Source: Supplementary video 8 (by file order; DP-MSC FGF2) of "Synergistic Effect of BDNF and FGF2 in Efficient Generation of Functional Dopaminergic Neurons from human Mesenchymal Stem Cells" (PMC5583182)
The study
The authors culture human mesenchymal stem cells from bone marrow, adipose tissue and dental pulp in a 12-day neuronal induction medium, with FGF2 alone or with BDNF added on day 9, and compare the cells' shape, markers and calcium responses.

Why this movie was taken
It is one of nine, covering three cell sources, each uninduced, FGF2 or FGF2 plus BDNF. This one shows dental pulp cells induced with FGF2 and no BDNF (the medium also contains EGF and B27). Cells were loaded with 10 µM Fura Red AM, a ratiometric calcium dye, and recorded on a confocal microscope at 488 and 457 nm for 3 minutes; 50 mM KCl, a depolarising stimulus, was added after a baseline. As a general property of this dye, 488 nm-excited signal falls when calcium rises, so brightness alone is not calcium level. Colour appears over a grey, transmitted-light-like image; which colour is which wavelength is not stated. Single panel; no clock, scale bar or KCl mark is visible in the two frames seen, and frame interval is not given.

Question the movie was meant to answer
Does the dye signal in these cells change after KCl is added, and if so, when and in which cells?

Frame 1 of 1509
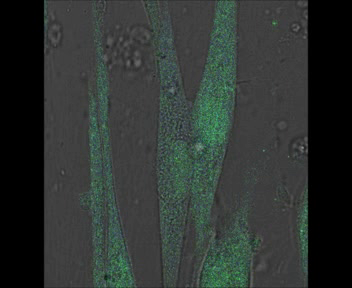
These are human dental pulp stromal cells, which come largely from neural crest. The file labels them as induced for 12 days with FGF2, but the paper's file for uninduced dental pulp cells carries this same recording, so their induction state is uncertain. They are long, tapering cells lying roughly parallel, some pressed side by side, and no branched, neurite-like arbor is visible in this field. Spindle shape cannot settle the matter, because uninduced stromal cells are often spindle-shaped too.

At rest, cells of this kind keep cytosolic calcium near 100 nM by pumping it out across the plasma membrane and into the endoplasmic reticulum. Raising external potassium to 50 mM depolarises the membrane. If the cells have working voltage-gated calcium channels, calcium should enter, perhaps with added release from stores, and then be cleared.

The cells have taken up Fura Red AM, and their esterases have presumably trapped it inside, since signal fills the cell bodies and processes. An oval, stronger region in the central cell is probably its nucleus. The neighbour touching it is brighter, especially around mid-body, but loading, thickness or calcium could each explain that. This is presumably the unstimulated baseline, and a response would have to appear as a change within each cell, ideally with opposite shifts in the two excitation signals.

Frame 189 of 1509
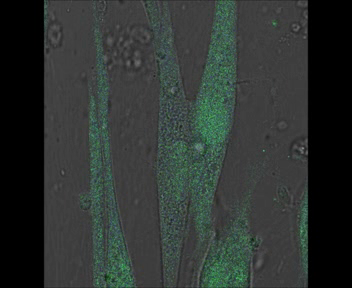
The cells appear to be holding calcium at a steady level, with no response visible yet. Dye signal in the paired slender cells, the central cell and its brighter neighbour varies no more than the grainy flicker of the recording, and no cell shows a lasting shift in the balance of its two signals. Leak of calcium into the cytosol is probably being matched by pumping across the plasma membrane and into the endoplasmic reticulum.

If playback covers the 3-minute recording evenly, this is roughly 22 seconds in, so KCl has probably not been added, but without a mark a failure to respond cannot be excluded.

The bright mid-body of the neighbour and the presumed nucleus of the central cell both persist. That makes a brief calcium transient an unlikely cause, and favours stable differences in dye content, thickness or compartment, though a sustained calcium difference remains possible. The cells also keep their outlines and contacts, with no sign of contraction or retraction.

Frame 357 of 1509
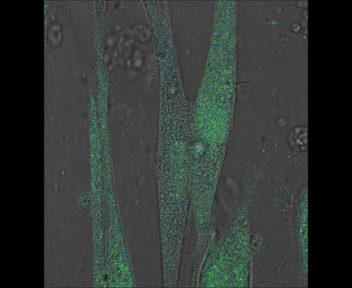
The cells have probably just been given KCl, and they have not yet responded. At about 40 seconds (frames 331 to 345, if playback is even) a burst of disturbance runs through the transmitted light, a loose granular body by the edge of the field jumps sideways, and the light level then settles slightly higher. The attached cells stay in place. Someone has most likely added fluid to the dish, since ordinary drift would not act within a second or two, although nothing in the recording labels it as KCl.

Up to that moment the cells hold a flat baseline. Both dye signals in the neighbour, the central cell and the slender cells stay within a few per cent of their starting values for 40 seconds, so bleaching and dye loss are negligible so far and calcium leak is being matched by pumping. In the second or two after the disturbance the balance between the two signals is unchanged, so no fast calcium entry is visible yet.

The neighbour's bright mid-body keeps a rounded lower edge, so it too is probably a nucleus. Small-molecule dyes often look stronger there because the surrounding cytoplasm is crowded with organelles that exclude them, which makes a local calcium rise a less likely explanation.

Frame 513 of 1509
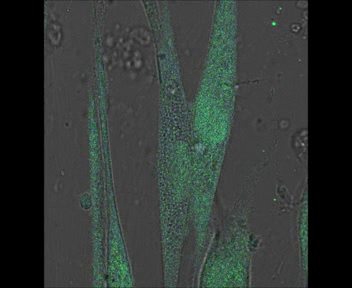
The two thick cells grow brighter in both dye signals, which is not how a calcium rise should look with this dye. From about 50 seconds the neighbour gains roughly a fifth and the central cell roughly a quarter, and the thick base of the slender cell gains too. Entering calcium should lower the 488 nm-excited signal while the other holds or rises. A joint gain fits a moving optical section better, and dye-bright specks lying outside the cells become brighter or come into view over the same period.

One feature could still be calcium. About 10 seconds after the probable KCl addition, the balance of the two signals in the neighbour, the slender cells and the broad cell below the neighbour moves by about 4 to 8 per cent in one direction and does not return, while the central cell's balance stays put. A small rise in calcium could do this, through channels or release from stores. However, extracellular specks also change their balance as they come into focus, so optics could as well.

Late in the interval, signal weakens in the thin upper ends of the slender cells and in the broad cell, and cell margins sharpen. The broad cell's faint extension remains in place, which argues against retraction.

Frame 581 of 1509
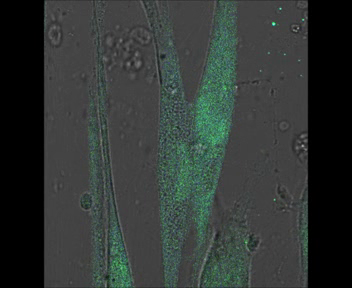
The cells now split by shape, with thin or spread cells losing dye signal while thick ones still gain. The central cell climbs to nearly half above its starting level and the neighbour reaches its maximum at about a quarter above. Meanwhile the slender cells' thin stretches and the broad cell fall steadily, the broad cell to about 60 per cent of its start. In every case both dye signals rise together or fall together. A calcium rise would push the 488 nm-excited signal down while the 457 nm-excited signal held or rose, and no cell does that here.

An optical section moving through cells of unequal height explains this pattern. Dye-bright specks on the bare substrate come into view where none showed before, and fine trails beside the cells sharpen, so the focal plane really is moving. If these lie on the substrate, the plane may be moving down, but the specks' own height is unknown.

The cells keep their outlines and contacts, and the central cell's nucleus stays as distinct from its cytoplasm as before, so nothing suggests that dye is escaping through rupture or that the cells are contracting. A small calcium response could still be hidden under the focus change.

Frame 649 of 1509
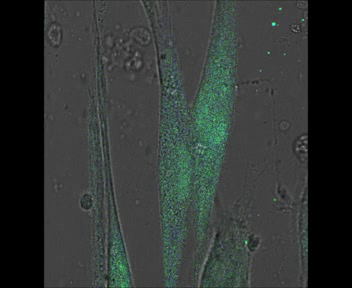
The neighbour, having just passed its maximum, now loses dye signal from its upper body downward. Its upper body falls by about a third and its presumed nucleus by about a tenth, while the lower edge of that nucleus holds. The two signals fall together and their balance barely moves during this interval, so the dimming itself does not report calcium. Calcium entry through voltage-gated channels should reach the whole cytosol within seconds, so loss that travels along one cell in step with shape fits a shifting optical section better.

The slender cells' thin stretches and the broad cell keep fading. The central cell does the opposite and is still gaining, reaching more than half above its starting level, most clearly toward its lower end. Bleaching or dye leakage would not brighten one cell while dimming those around it. More substrate specks are in view, which again points to focus.

The central cell's nucleus stays visible, and outlines and contacts hold, with no sign of contraction.

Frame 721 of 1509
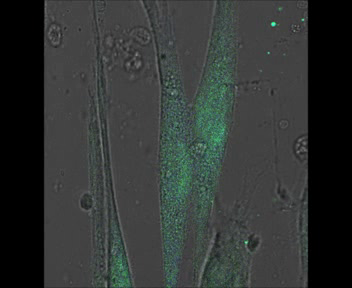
The neighbour continues to dim in both dye signals, with no abrupt or cell-wide calcium response in any cell. Over about 9 seconds its presumed nucleus loses about a fifth of each signal in equal proportion, and its upper body and thin lower tail lose more. Because the balance does not move, this fading gives no evidence of calcium entry. The central cell stays near its maximum, about half above its starting level, with its nuclear contrast intact.

Granules in the upper central cell become easier to resolve in the transmitted-light contrast, which fits continuing focus drift through cells of unequal height. They are probably lysosomes, endosomes or lipid droplets. The rounded granule cluster beside the neighbour's nucleus also sharpens and carries little dye. It resembles the loose bodies nearby, so it may be debris lying on the cells rather than a group of organelles.

Cell outlines and contacts persist, so these cells are not visibly contracting or rupturing.

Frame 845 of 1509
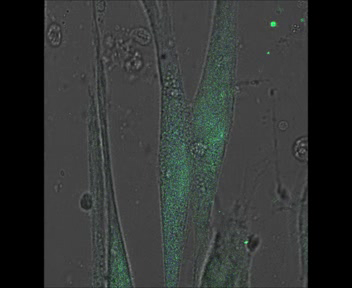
Fading now reaches every cell, including the central cell, and still without an abrupt depolarisation response, about 100 seconds in if playback is even. The neighbour's presumed nucleus loses about 30 per cent, leaving a strong patch at its lower edge, and the thick base of the slender cell loses about a quarter. The central cell turns from gain to loss, with its upper body down by about a quarter and its lower body by about a tenth. Calcium passes readily through nuclear pores, so a rise could dim nucleus and cytoplasm together. However, the neighbour's two signals fall in proportion, so calcium entry is not demonstrated.

The thickest regions are the last to dim, as expected if the optical section is leaving one cell height after another. Several tiny specks outside the cells, which had come into view only recently, fade out again in the same interval. They cannot report cytosolic calcium, and their coming and going marks the passage of the focal plane. Bleaching may add a little, but the flat signal before the disturbance makes it an unlikely main cause.

The neighbour's lower body looks marginally narrower, but sharper margins could account for this, so contraction remains unproven.

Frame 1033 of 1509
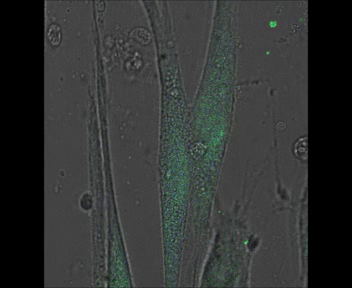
The cells dim by similar amounts now, with no abrupt depolarisation response roughly two minutes in if playback is even. The central cell, which had already begun to fade, loses about a fifth along its length, and the neighbour's presumed nucleus and the thick base of the slender cell lose about the same. The central cell has therefore only come back to about its starting brightness, while the neighbour lies at less than half of its own. Some 80 seconds have passed since the probable KCl addition, so these cells are not mounting a large, fast calcium entry if KCl reached them.

The fading is shared by all the cells, which weakens the idea of a slow calcium rise in the neighbour alone. No opposite gain appears in the second signal. A focal plane still moving slowly is the likeliest cause, with some bleaching or dye export possible.

The strong patch at the lower edge of the neighbour's presumed nucleus flickers with the grain of the recording and is not a transient. Cell outlines, contacts and the granule cluster stay put, so contraction remains unsupported.

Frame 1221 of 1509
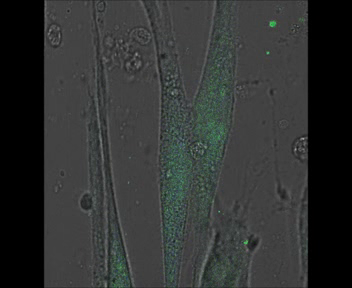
The cells still mount no abrupt depolarisation response, now about 145 seconds in if playback is even. In the neighbour, the central cell and the thick base of the slender cell, the two dye signals stay mixed in much the same proportion, varying no more than the recording's flicker. The dimming has largely levelled off in all three, with only about 5 per cent more lost over the interval, and none of it has recovered. If calcium had caused it, calcium would have to be staying elevated in every cell at once, with entry and clearance balanced at a new level. A focal plane that has settled explains this more simply, and the small continuing loss could be bleaching or dye export.

The stronger patch at the lower edge of the neighbour's presumed nucleus changes shape without a lasting rise, so it is not a nuclear calcium signal. The attached cells keep their outlines and contacts, so neither contraction nor detachment is apparent.

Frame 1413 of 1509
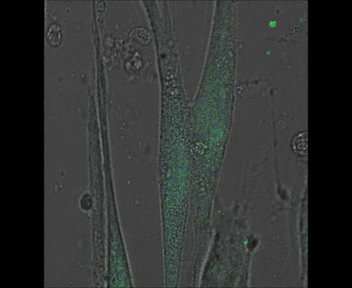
The cells still mount no abrupt depolarisation response, now about 170 seconds in if playback is even. Little of the recording remains, so a fast, large calcium entry looks absent from this field, provided the disturbance near 40 seconds was the KCl. Cells with few working voltage-gated calcium channels could behave this way, but so could cells with small responses hidden in the noise and the focus change.

The central cell's upper body stays weak in dye signal while its lower body keeps more. The strong patch at the neighbour's nuclear edge varies in shape without a lasting rise or fall. In neither cell do the two signals part in opposite directions, and both have been nearly flat through this interval, so the cells seem to be in a steady state. The earlier dimming still fits focus drift better than calcium entry, with bleaching or dye loss as minor contributors. The cells' outlines and contacts hold.

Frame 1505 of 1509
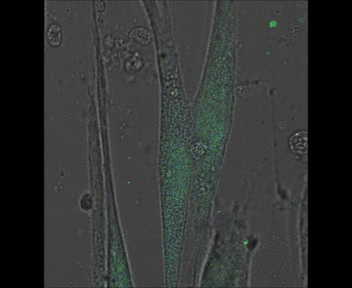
The recording closes with no abrupt depolarisation response visible in any of these cells. The central cell, its neighbour and the thick base of the slender cell keep roughly the same mix of the two dye signals, with no sustained opposite shift. If the disturbance near 40 seconds was the KCl, these cells probably had too few working voltage-gated calcium channels for a large, fast entry, or cleared calcium quickly enough to keep any rise small. In other work, human dental pulp cells showed only a few voltage-gated sodium and potassium currents after 21 days of conventional induction (PMC11756023), though calcium channels were not the subject there.

The best remaining candidate for a response is the small shift in signal balance that began about 10 seconds after the disturbance in the neighbour, slender and broad cells. It is only a few per cent and overlaps the start of the focus change.

The central cell's presumed nucleus remains an oval about twice as strong as the cytoplasm beside it, and the patch at the neighbour's nuclear edge only flickers. Cell outlines and contacts hold to the end.

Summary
These human dental pulp stromal cells are long, tapering and partly aligned. They are labelled as induced with FGF2, but the paper's uninduced dental pulp file is the same recording, so their induction state is uncertain. At rest, pumps in the plasma membrane and endoplasmic reticulum balance calcium leak. If the cells have enough working voltage-gated calcium channels, KCl depolarisation should let calcium enter within seconds, after which the pumps clear it.

Times assume even playback over 3 minutes. For about 40 seconds both dye signals were flat. At frames 331 to 345 (about 40 seconds) a burst of disturbance in the transmitted light and a jump of loose debris probably mark the KCl addition. From about 50 seconds both signals rose together in the thick cells, to about a quarter above baseline in the neighbour (near frame 570) and more than half in the central cell (near frames 630 to 690), and then fell together. The slender cells' thin stretches and the broad cell fell from about frame 480 with little prior gain. Fading was shared by all cells by frame 1033 and then largely levelled off, leaving the slender and broad cells near a fifth of their starting signal, the neighbour near two fifths and the central cell about 85 per cent. Specks outside the cells came into and out of view over the same period, so a moving focal plane explains most of this. The main cells kept their outlines and contacts throughout.

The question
This movie answers only partly. The dye signal does change after the probable KCl addition, in all the cells, but the large changes run the same way in both signals and follow cell shape, so they mostly report focus. No abrupt, cell-wide shift with opposite changes is visible, so a large, fast calcium entry is unlikely. One small candidate remains: about 10 seconds after the disturbance, the balance between the signals moved by about 4 to 8 per cent in the neighbour, slender and broad cells, but not in the central cell. The direction matches that seen after similar disturbances in companion movies, including FGF2 plus BDNF dental pulp cells, whose balance shifted by about a third. A ratio normally corrects for loading, focus and bleaching (PMC4383592), yet here extracellular specks also changed balance as focus passed through them, so a calcium rise is not established. The same recording also cannot serve both as the induced sample and as its own uninduced control.

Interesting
1. Cells change unequally: thin and spread cells fade first, the neighbour brightens and then fades, and the central cell peaks last. They might differ in calcium channels or clearance, but unequal height in a shifting focal plane is likelier. Confidence in a physiological difference is low. Per-cell ratios with z-stacks, a vehicle-addition control, calcium-free medium, channel blockers and a final ionomycin response would test it.

2. The presumed nuclei carry stronger dye signal than surrounding cytoplasm throughout. Organelles may exclude dye from the cytoplasm, or nuclear dye may behave differently. Confidence is moderate for the pattern, low for its cause. A DNA stain and separate nuclear and cytoplasmic calibration would help.

3. A rounded body against a slender cell carries faint dye signal at frame 513 but little by frame 721. It could be a bleb, an attached cell fragment or overlying debris; its fading tracks that of the thin cell beside it, so focus may explain it. Confidence is low. Membrane and annexin V staining, with z-stacks, could distinguish these.

